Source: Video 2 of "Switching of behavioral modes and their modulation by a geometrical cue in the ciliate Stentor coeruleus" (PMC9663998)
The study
The authors film single Stentor, large one-celled ciliates that can swim freely or anchor by the posterior end to feed, and measure cell length, speed and position in shallow chambers with or without an added structure. They use three established shape names: droplet, cone and trumpet. The oral apparatus is at the anterior end.

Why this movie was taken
It is a close view of one cell in a chamber with the structure. The agarose chamber is 5 mm wide and 0.3 mm deep, with a disk-like structure 2.5 mm wide; the narrowing spaces between structure and chamber wall are called crescent areas, and their tips are dead ends. This view is one crescent area; the pale lines are presumably its borders. The cells were wild-collected and starved for several hours. Single panel, brightfield under dim red light, no fluorescent marker; the cell appears dark. Recorded at 4 frames per second; printed clock 0.0 to 190.0 s. Scale bar 0.5 mm.

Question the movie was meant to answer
How do a cell's movement, shape, position and orientation change, if at all, while it is in a crescent area?

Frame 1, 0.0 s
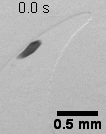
A single Stentor coeruleus, one very large cell, sits in a wedge of water that narrows between what are probably the outer chamber wall and the disk edge, ending in a dead end. From other work, a ring of membranelles, compound cilia around the anterior oral apparatus, drives feeding currents and helps body cilia propel the cell. Contractile myonemes shorten it within milliseconds, while microtubule-based ribbons under the cortex support slower re-extension. A swimming Stentor is usually a compact droplet; to feed, it attaches by its posterior holdfast and lengthens into a trumpet, with the oral end spread open. Anchoring commits a cell to one place, so the experiment asks whether confining geometry affects where and how it does so.

Here the cell is about 0.37 mm long and 0.13 mm wide, closest to the droplet form, with no drawn-out stalk or flared oral end, so it is probably in its swimming state. It lies beside and roughly parallel to the presumed outer wall, still well short of the tip. Its blunter end, probably the anterior, points into the narrowing space and its tapered end toward the open side. One frame cannot show whether it is moving, or establish its polarity firmly, since the oral cilia are unresolved.

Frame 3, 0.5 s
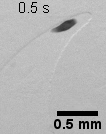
The Stentor is swimming forward, deep into the narrowing space. It advances about 0.5 mm in 0.5 s, roughly 1 mm/s or nearly three body lengths per second, with its blunter end leading. This supports the earlier guess that the blunt end is anterior. At this size and speed, viscous drag would stop a coasting cell almost at once, so body cilia and oral membranelles are probably beating throughout, although neither is resolved.

The cell keeps its compact droplet shape, only slightly shorter in outline, with no sign of a whole-body contraction or of elongation for feeding. A small roll or tilt could explain the changed outline, since Stentor is known to rotate as it swims.

Its long axis turns by about 10° as it follows the bend of the presumed outer wall, so the boundary probably guides it. The anterior is now about 0.2 mm from the dead end, where the gap approaches the cell's own width. Entry alone does not show that it prefers this site.

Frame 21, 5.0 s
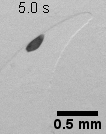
The Stentor reaches the dead end, turns around inside it and swims back out. By 1.0 s its blunt end fills the tip. At 2.0 s its outline is almost round, about 0.16 mm across, and by 3.0 s the blunt end faces the open side. The pale, tapered end now trails, so the cell has reversed its orientation rather than simply backing out, further supporting the blunt end as anterior.

The brief rounding probably combines bending or tilting in the 0.3 mm depth with some myoneme shortening. The outline recovers to about 0.3 mm within roughly 1.5 s, faster than Stentor usually re-extends after a full contraction, so pivoting alone could explain much of it. Mechanical contact with the walls may have triggered the turn, but that is a guess.

The cell leaves slowly, then reaches about 0.5 mm/s, half its entry speed, beside the presumed outer wall. It remains a droplet: this first visit led to no anchoring.

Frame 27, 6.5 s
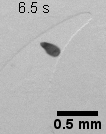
The Stentor abandons its exit: it stops beside the presumed outer wall, backs up slightly, then turns and swims across the gap toward the presumed disk edge. Between 5.0 and 5.5 s it creeps forward at under 0.1 mm/s. By 6.0 s its whole body has shifted about 0.05 mm back toward the dead end, and by 6.5 s its blunt anterior has swung roughly 90° and lies next to the disk edge. In ciliates generally, Ca²⁺ entry can reverse the ciliary beat and produce this stop, back and turn sequence; a brief reversal is probable here, although the beat is not resolved and the trigger is unknown.

The cell stays close to 0.3 mm long, so no full myoneme contraction is evident. Its broader front and narrower rear at 6.0 s could reflect a roll or mild cortical reshaping. The posterior then leaves the wall, moving about 0.1 mm, which argues against lasting holdfast attachment there. The cell is still a swimming droplet inside the crescent.

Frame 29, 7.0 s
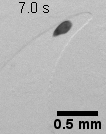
The Stentor completes its turn and swims back toward the dead end, cancelling the exit it began a few seconds ago. Its blunt anterior swings a further 65-70° in the same rotational direction as before, from facing the presumed disk edge to facing the tip. The cell body moves about 0.3 mm, roughly 0.6 mm/s, and ends up beside the presumed outer wall with its front about 0.25 mm from the tip.

Forward ciliary beating has therefore probably resumed after the suspected brief reversal. Contact with the disk edge may have helped deflect the cell, but uneven beating of oral and body cilia could turn it without contact.

The posterior travels almost 0.2 mm, so the holdfast is not anchoring it, and the length stays near 0.28 mm, without net contraction or elongation. This second approach could reflect repeated local searching, or simply walls redirecting a swimmer in a narrow space; one return cannot separate them.

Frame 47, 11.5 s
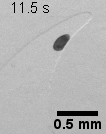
The Stentor repeats its first visit: it enters the dead end, reverses inside it and comes back out blunt end first, this time along the presumed disk edge. By 8.0-8.5 s its front is pressed into the tip and looks lobed, probably because the soft cortex deforms against the walls. At 9.0 s its outline is dark, nearly round and only about 0.13 mm across, and by 10.0 s the pale posterior lies at the tip. A sphere of this cell's volume should be roughly 0.17 mm across, so the turn probably tips the long axis into the chamber depth, strengthening the earlier case for pivoting over contraction alone.

The cell leaves at about 0.3 mm/s, then slows to about 0.1 mm/s by 11.5 s, so net ciliary thrust has probably fallen. Its rear still moves with the body, and it remains a 0.25 mm droplet, so it has not anchored. Two returns to the tip fit local searching, but also simple trapping by the walls.

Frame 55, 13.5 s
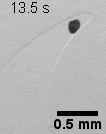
The Stentor again gives up leaving the crescent, and this time it turns about its rear. It is almost stalled at 12.0 s. By 13.5 s its blunt anterior has swung roughly 165°, past the presumed outer wall and round to within about 20° of the tip direction. Forward ciliary thrust has probably given way to uneven beating. The cell turns in the opposite sense to its earlier aborted exit, each time swinging away from the wall beside it, which suggests that wall contact helps set the direction.

From 12.5 s the tapered posterior stays within about 0.05 mm of one place on the disk edge while the anterior sweeps round. Brief holdfast adhesion could make this pivot, but so could a rear end resting against the wall and sliding a little; one second cannot establish anchoring.

The outline shortens from about 0.25 to 0.20 mm over a second, too gradual for a full myoneme twitch, so tilt or mild shortening is likelier. There is no trumpet-like elongation.

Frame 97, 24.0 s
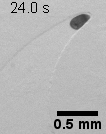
The Stentor returns to the dead end anterior first and stays in it for about 9 s, far longer than its earlier visits, but it does not keep hold of one spot. Its front is in the tip at 15.0 s. From 15.5 to 19.0 s the cell is compact and dark, about 0.16-0.18 mm long and almost motionless, and its polarity is hidden. At 19.5 s it rounds further and moves off the tip by about 0.06 mm; by 20.0 s it has lengthened to 0.24 mm with its pale, tapered posterior pointing into the tip and the broad anterior facing open water. By 20.5 s it has pushed back in, rear first.

It had therefore probably completed its turn only at about 19.5 s, and that move argues against one holdfast attachment for the whole stay. Brief adhesion afterwards is possible; wedging, weak ciliary thrust or a short backward beat could hold it equally well.

The cell shortens again to 0.18 mm at 22.0-23.0 s and reaches 0.27 mm at 24.0 s. Tilting into the chamber depth explains these changes, since the compact outlines are also darker, but myoneme shortening and re-extension may add to them. The cell now approaches a cone, and a small spot in its broad end may belong to the oral region. It has not formed a feeding trumpet.

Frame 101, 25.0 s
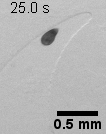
The Stentor swims out of the dead end blunt anterior first, ending its stay of about 9 s there. It covers roughly 0.18 mm in the first half-second and 0.24 mm in the second, speeding up to nearly 0.5 mm/s, so net forward thrust from its cilia has probably risen. The posterior moves about as far as the body, and no stretched stalk is visible. Any holdfast adhesion during the stay was therefore brief and readily released, and wedging or weak thrust could explain the pause equally well.

The cell stays about 0.27 mm long. Its flank, flattened against the presumed disk edge at 24.0 s, becomes rounded once clear, and a narrower pale posterior stands out. Wall contact thus probably produced part of the apparent cone; the cell is again a swimming droplet. It follows the presumed outer wall outward and is still inside the crescent, so this may be another incomplete exit.

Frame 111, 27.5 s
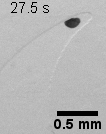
The Stentor abandons this exit too and returns toward the dead end. By 26.0 s it has almost stopped beside the presumed outer wall, still a 0.27 mm droplet with its pale posterior toward the tip, so net ciliary thrust has probably fallen. The body then moves about 0.2 mm inward by 27.0 s and a similar distance in the next half-second, roughly 0.35 mm/s, bringing its leading end within about 0.15 mm of the tip.

The cell also becomes darker and shorter, about 0.2 mm long, with its flank toward the outer wall flattened. Tilting into the depth would explain the darker, smaller outline, but mild myoneme shortening may contribute. At 27.0 s its paler end still seems to lead, which fits backing up by ciliary reversal; by 27.5 s the leading end looks blunter, which fits a turn. Polarity is therefore uncertain. The whole body travels, so the cell is not anchored, and its repeated returns still fit either local searching or wall trapping.

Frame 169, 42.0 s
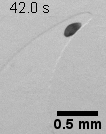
The Stentor enters the dead end again, stays about 12 s and reverses its orientation there three times before starting out blunt anterior first. From 28.0 to 30.0 s its pale, tapered posterior faces open water, so it goes in anterior first. After a compact, dark outline at 30.5 s, the pale end lies toward the tip by 34.0 s. After another at 35.5 s, the tapered posterior faces outward again from 36.5 to 38.5 s, now against the disk edge. It rounds a third time at 39.5 s and emerges by 41.5 s with the posterior toward the tip.

The cell is therefore turning in place rather than resting, and a holdfast fixed at one spot cannot explain the stay. Repeated forward swimming into a dead end, each time followed by a turn, would keep it there; wedging may help. These turns pass through outlines only 0.15-0.17 mm long, against about 0.25 mm between them. The compact outlines are also the darkest, so the long axis probably tips into the chamber depth, as in earlier turns, with myoneme shortening and soft cortex pressing on the walls as possible additions.

By 42.0 s the posterior points toward the tip but lies about 0.15 mm from it, and the cell is again a 0.25 mm droplet, not a feeding trumpet.

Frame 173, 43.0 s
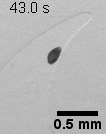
The Stentor swims out along the presumed disk edge with its blunt anterior leading, so its cilia are probably again producing steady forward thrust. It speeds up from about 0.3 mm/s in the first half-second to about 0.45 mm/s in the second, close to its earlier exit speeds. The pale posterior travels as far as the body, nearly 0.4 mm, and trails no stretched stalk, so the roughly 10 s stay left no lasting holdfast attachment.

The cell's long axis turns by about 20° as the disk edge curves, which supports guidance by the boundary, here the inner one. Its length stays near 0.25 mm, with no sign of contraction or elongation for feeding. A small notch appears near the anterior on the flank facing the disk at 42.5 s; it could be the oral region rolling into profile, or soft cortex indented by the wall. The rear is now about 0.5 mm from the tip, but the cell is still inside the crescent, and earlier exits were abandoned.

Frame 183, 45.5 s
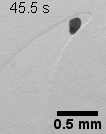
The Stentor breaks off this exit as well, first backing toward the dead end and then swinging its anterior round to face it. It has stalled by 43.5 s, then moves about 0.14 mm inward in half a second with its tapered posterior leading. This is clearer backward movement than at 6.0 s, so ciliary beat reversal is now the likeliest cause, although beating is unresolved and its trigger unknown.

The anterior swings away from the disk edge throughout, about 50° by 45.0 s and roughly another 120° by 45.5 s, ending about 20° from the tip direction. The posterior slides about 0.1 mm along the edge, then stays nearly in place during the fast swing. As at 13.5 s, it may rest against the wall or adhere briefly, but it is not lastingly anchored.

The cell shortens modestly to about 0.21 mm, then partly recovers, fitting tilt or mild contraction. It remains a droplet.

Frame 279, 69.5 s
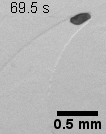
The Stentor pauses facing the dead end, enters it anterior first, turns round and then stays longer than on any earlier visit, so it is probably settling by the holdfast. From 46.0 to 47.5 s it barely moves, with its posterior against the disk edge and its front about 0.14 mm from the tip; brief adhesion or idle cilia could explain this. It swims in by 49.0 s with the tapered posterior trailing, rounds up at 50.0 s, and from about 52.0 s the narrower end lies in the tip and the broad anterior faces open water.

Through 69.5 s the tip end stays within about 0.03 mm of one place. The anterior, however, swings back and forth: toward the outer wall at 51.5-53.5, 62.0-63.0 and 68.0-69.5 s, toward the disk edge at 55.5-58.5 and 65.0-66.5 s. Between these positions the outline shrinks from about 0.23-0.27 mm to a dark 0.15-0.19 mm (54.5, 60.0, 64.0 and 67.0 s). Tipping into the chamber depth about a held rear would explain this, perhaps with mild myoneme shortening. The compact moments hide polarity, so a further quick turn cannot be excluded.

Pivoting about a held rear fits adhesion better than forward thrust into the tip, but wedging remains possible. The cell is still compact, without a feeding trumpet, and two long stays ended in departure.

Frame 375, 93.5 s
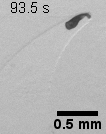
The Stentor is now anchoring and lengthening: its posterior stays at the dead end while the body draws out, in advances and retreats, from a droplet into a bent cone. It is compact and nearly still until about 75 s, then stretches straight to about 0.32 mm by 79.0 s. At 80.0-81.0 s the body moves back and a narrow, hooked posterior appears. A second retreat at 86.0-88.0 s brings the body close to the tip, about 0.26 mm long, with the posterior folded beside it. From 89.0 s it extends again, reaching roughly 0.35 mm along its curve by 93.5 s, with the posterior thinned to about 0.05 mm.

The posterior end stays within about 0.02 mm of one spot, apparently against the disk edge. A rear this slender no longer fills the tip, so holdfast adhesion now explains the stay better than wedging. The slow parts of the growth fit extension by the cortical microtubule ribbons with myonemes relaxed. The retreats, with a posterior that bends as the body comes back, suggest that the body also shifts against a flexible, tethered rear, through changing ciliary thrust or graded myoneme tension; the beat is not resolved.

The anterior faces open water, where it could draw feeding currents. Its front looks squared and angular from 86.0 to 89.5 s, possibly the oral region in profile, but it has not flared, so this is not yet a clear trumpet.

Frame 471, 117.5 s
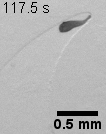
The Stentor stays anchored at the dead end and extends into a long cone, then partly shortens without letting go. It straightens its hooked posterior by 97.5 s and lengthens from about 0.35 to 0.5 mm by 105.5 s, roughly 0.012 mm/s. This slow rate further supports microtubule-ribbon extension with relaxed myonemes. The posterior end stays within about 0.03 mm of one spot as the slender stalk straightens and bends again, strengthening the case for holdfast adhesion.

The anterior faces open water and looks cut off square from 101.5 to 113.5 s. A paler round patch there, clearest at 97.5-101.5 s, is probably the oral region, perhaps open for feeding, but currents are not visible and the end barely flares, so a full trumpet is not established.

From about 116.0 s the cell shortens gradually to about 0.43 mm at 117.5 s, with a rounder, broader front and an S-shaped stalk. In other work a full myoneme contraction rounds a Stentor up within about 20 ms (PMC8017755), so this is not one. Graded myoneme tension, the body pushed back onto its stalk by altered ciliary thrust, or tilt could each contribute.

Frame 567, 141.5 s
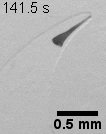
The anchored Stentor opens its oral end and draws out into a trumpet, so it has probably entered its feeding posture. The partial shortening at 117.5 s did not lead to release. The anterior stays only about 0.10 mm across until 125.5 s, then flares to about 0.15 mm by 129.5 s, before most of the lengthening. A rounded rim with a pale spot appears there, probably the membranelle-edged oral field and perhaps the mouth cavity; the spot's later fading fits a small roll or tilt.

The cell then lengthens from about 0.43 to 0.53 mm by 141.5 s, its longest yet, at roughly 0.006 mm/s. This steady growth again fits microtubule-ribbon extension with relaxed myonemes. The stalk straightens and thins to about 0.03 mm while its end stays put, making holdfast anchorage convincing.

The body swings about 15-20° toward the disk edge, aiming its oral end along the crescent toward open water. This could improve access to food, but feeding currents are not visible and the walls may simply limit its direction.

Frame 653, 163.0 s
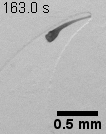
The anchored Stentor holds its trumpet posture and keeps lengthening, then swings and probably rolls its oral end toward the presumed outer wall without letting go. It grows from about 0.53 to 0.6 mm by 159.5 s, roughly 0.004 mm/s, continuing the slow extension attributed to cortical microtubule ribbons with relaxed myonemes. Its posterior end stays fixed at the dead end.

From 145.0 to 156.0 s, the flared anterior shows a pale spot near its disk-side edge, probably the mouth cavity within the oral field. The spot has faded by 159.5 s; by 163.0 s a notch and pale patch lie on the outer-wall flank. This fits a roll about the long axis, although wall contact could also dent the cortex. The front now spans only about 0.10 mm, so the roll may hide the flare, or the rim may have partly closed.

The stalk bows along the outer wall while total length holds, arguing against contraction. Uneven ciliary thrust on a flexible, tethered body could cause this reorientation, perhaps sampling a new direction, but feeding flow remains unseen.

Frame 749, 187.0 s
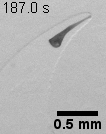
The anchored Stentor withdraws to less than half its length over about 3 s, then rebuilds its trumpet at the same attachment site. It keeps its bowed posture near 0.6 mm until 172.5 s. The shortening is smooth: about 0.58 mm at 173.0 s, 0.41 at 174.0 and 0.26 at 175.5-177.0 s, at most 0.17 mm/s. First the stalk arches near its attachment as the body moves back; then it thickens and darkens into a short hook. The oral end stays squared rather than rounding up.

This is not the classic myoneme twitch, which turns a trumpet into a sphere at 10-20 cm/s, within about 20 ms (PMC8017755). Graded myoneme shortening, or altered ciliary thrust pushing the body back onto a flexible stalk, would fit the speed; neither is resolved, and the trigger is unknown.

The holdfast survives: the posterior end stays at the dead end, so the cell withdraws without giving up its site. Recovery begins slowly, to 0.38 mm at 179.0 s, then leaps to 0.56 mm by 180.0 s and is nearly complete by 183.0 s. Elongation by microtubule sliding after a contraction is put at 1-2 min (PMC8017755), so ribbons alone probably do not explain that leap; ciliary pull straightening the stalk may help.

By 187.0 s the oral end flares again to about 0.15 mm, with the presumed mouth cavity back on the disk side, so the cell has probably resumed its feeding posture.

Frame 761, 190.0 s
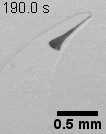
The anchored Stentor holds its rebuilt trumpet at the same holdfast site and finishes its recovery by reshaping rather than by growing. Its length changes little, by about 0.02 mm, and ends close to 0.6 mm, nearly the length it had before it withdrew. The fast extension of a few seconds earlier is over, as expected if the cortex and stalk are near their relaxed length.

The bend in the body straightens and the stalk thins toward the dead end, so the last recovery is mainly a redistribution of cell volume toward the front. The oral end stays about 0.15 mm across, but its rim flattens and gains a sharper disk-side corner. The presumed mouth cavity shifts to that corner and fades, which fits a slight roll or tilt. Feeding currents remain unseen.

After several visits without lasting attachment, this cell has settled in the narrow tip, its oral end toward open water, and kept its site through a deep withdrawal. One cell cannot show whether it chose the tip or was trapped there first.

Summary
A Stentor swims by ciliary beating as a compact droplet. To feed, it anchors by its posterior holdfast and extends, probably by microtubule-ribbon sliding with relaxed myonemes. Here the cell entered the crescent anterior first at about 1 mm/s (0.5 s), reached the dead end, turned and started out. It abandoned four exits (about 5-7, 11.5-13.5, 25-27.5 and 43-45.5 s), stalling or backing up before returning, with probable changes in ciliary beat. Its first two tip visits lasted a few seconds and the next two about 9 and 12 s, but in those it shifted or turned round in place, so it was not anchored.

From about 52 s its posterior stayed in the tip while the anterior swung between the walls. The body drew out into a cone by 93.5 s, with two retreats on the way, reached 0.5 mm by 105.5 s, and opened into a trumpet at 129.5-141.5 s. From 172.5 to 175.5 s it withdrew smoothly from about 0.6 to 0.26 mm without releasing, too slowly for a myoneme twitch. It re-extended mostly within one second (179-180 s) and ended near 0.6 mm, apparently in feeding posture. Feeding flow was not visible.

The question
The movie answers clearly for this cell, but only partly for the crescent's effect. Movement changed from fast swimming (0.0-0.5 s) to repeated short trips (to 45.5 s), then anchorage (probable from about 52 s, convincing by 93.5-141.5 s). Shape went from droplet (0.0, 11.5 and 42.0 s) to cone (93.5-105.5 s) to trumpet (141.5 and 190.0 s). Position narrowed to the dead end. Orientation reversed: it entered anterior first but anchored posterior in the tip, oral end toward open water. In a companion movie of the same paper, one cell in a chamber without the structure kept swimming for all 150 s even with a long trailing stalk, slowing from about 0.9 to 0.1 mm/s. A trumpet-like outline alone therefore does not show anchorage; here the fixed posterior does. One cell in each setting cannot separate preference for the tip from trapping by walls, or from settling that would have happened anywhere.

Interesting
1. The withdrawal (up to 0.17 mm/s) and the fast part of the recovery (about 0.18 mm/s) have similar speeds, within the range of this cell's swimming. A full contraction takes about 20 ms and elongation by microtubule sliding 1-2 min (PMC8017755). Ciliary thrust may therefore push the anchored body back onto its flexible stalk and pull it out again, or myonemes may shorten in a graded way. The speeds are measured; the cause is a guess. Test: film cilia and tracer beads at high speed during withdrawals, and inhibit body cilia with nickel or myonemes with potassium iodide.

2. Exits failed four times, often with stalling or backing, some beside open water. This could be active local searching or wall-triggered avoidance. The returns are certain, the cause is not. Test: track many cells, compare turning positions with a simulated wall-following swimmer, and vary crescent angle and wall chemistry.

3. Tip stays lengthened before final anchoring, suggesting growing adhesiveness or residue left at the site, although the cell was still turning in place during the fourth. Confidence is low, with only five visits. Test: measure dwell times across cells, image posterior contact at high magnification, and offer fresh versus previously visited tips.

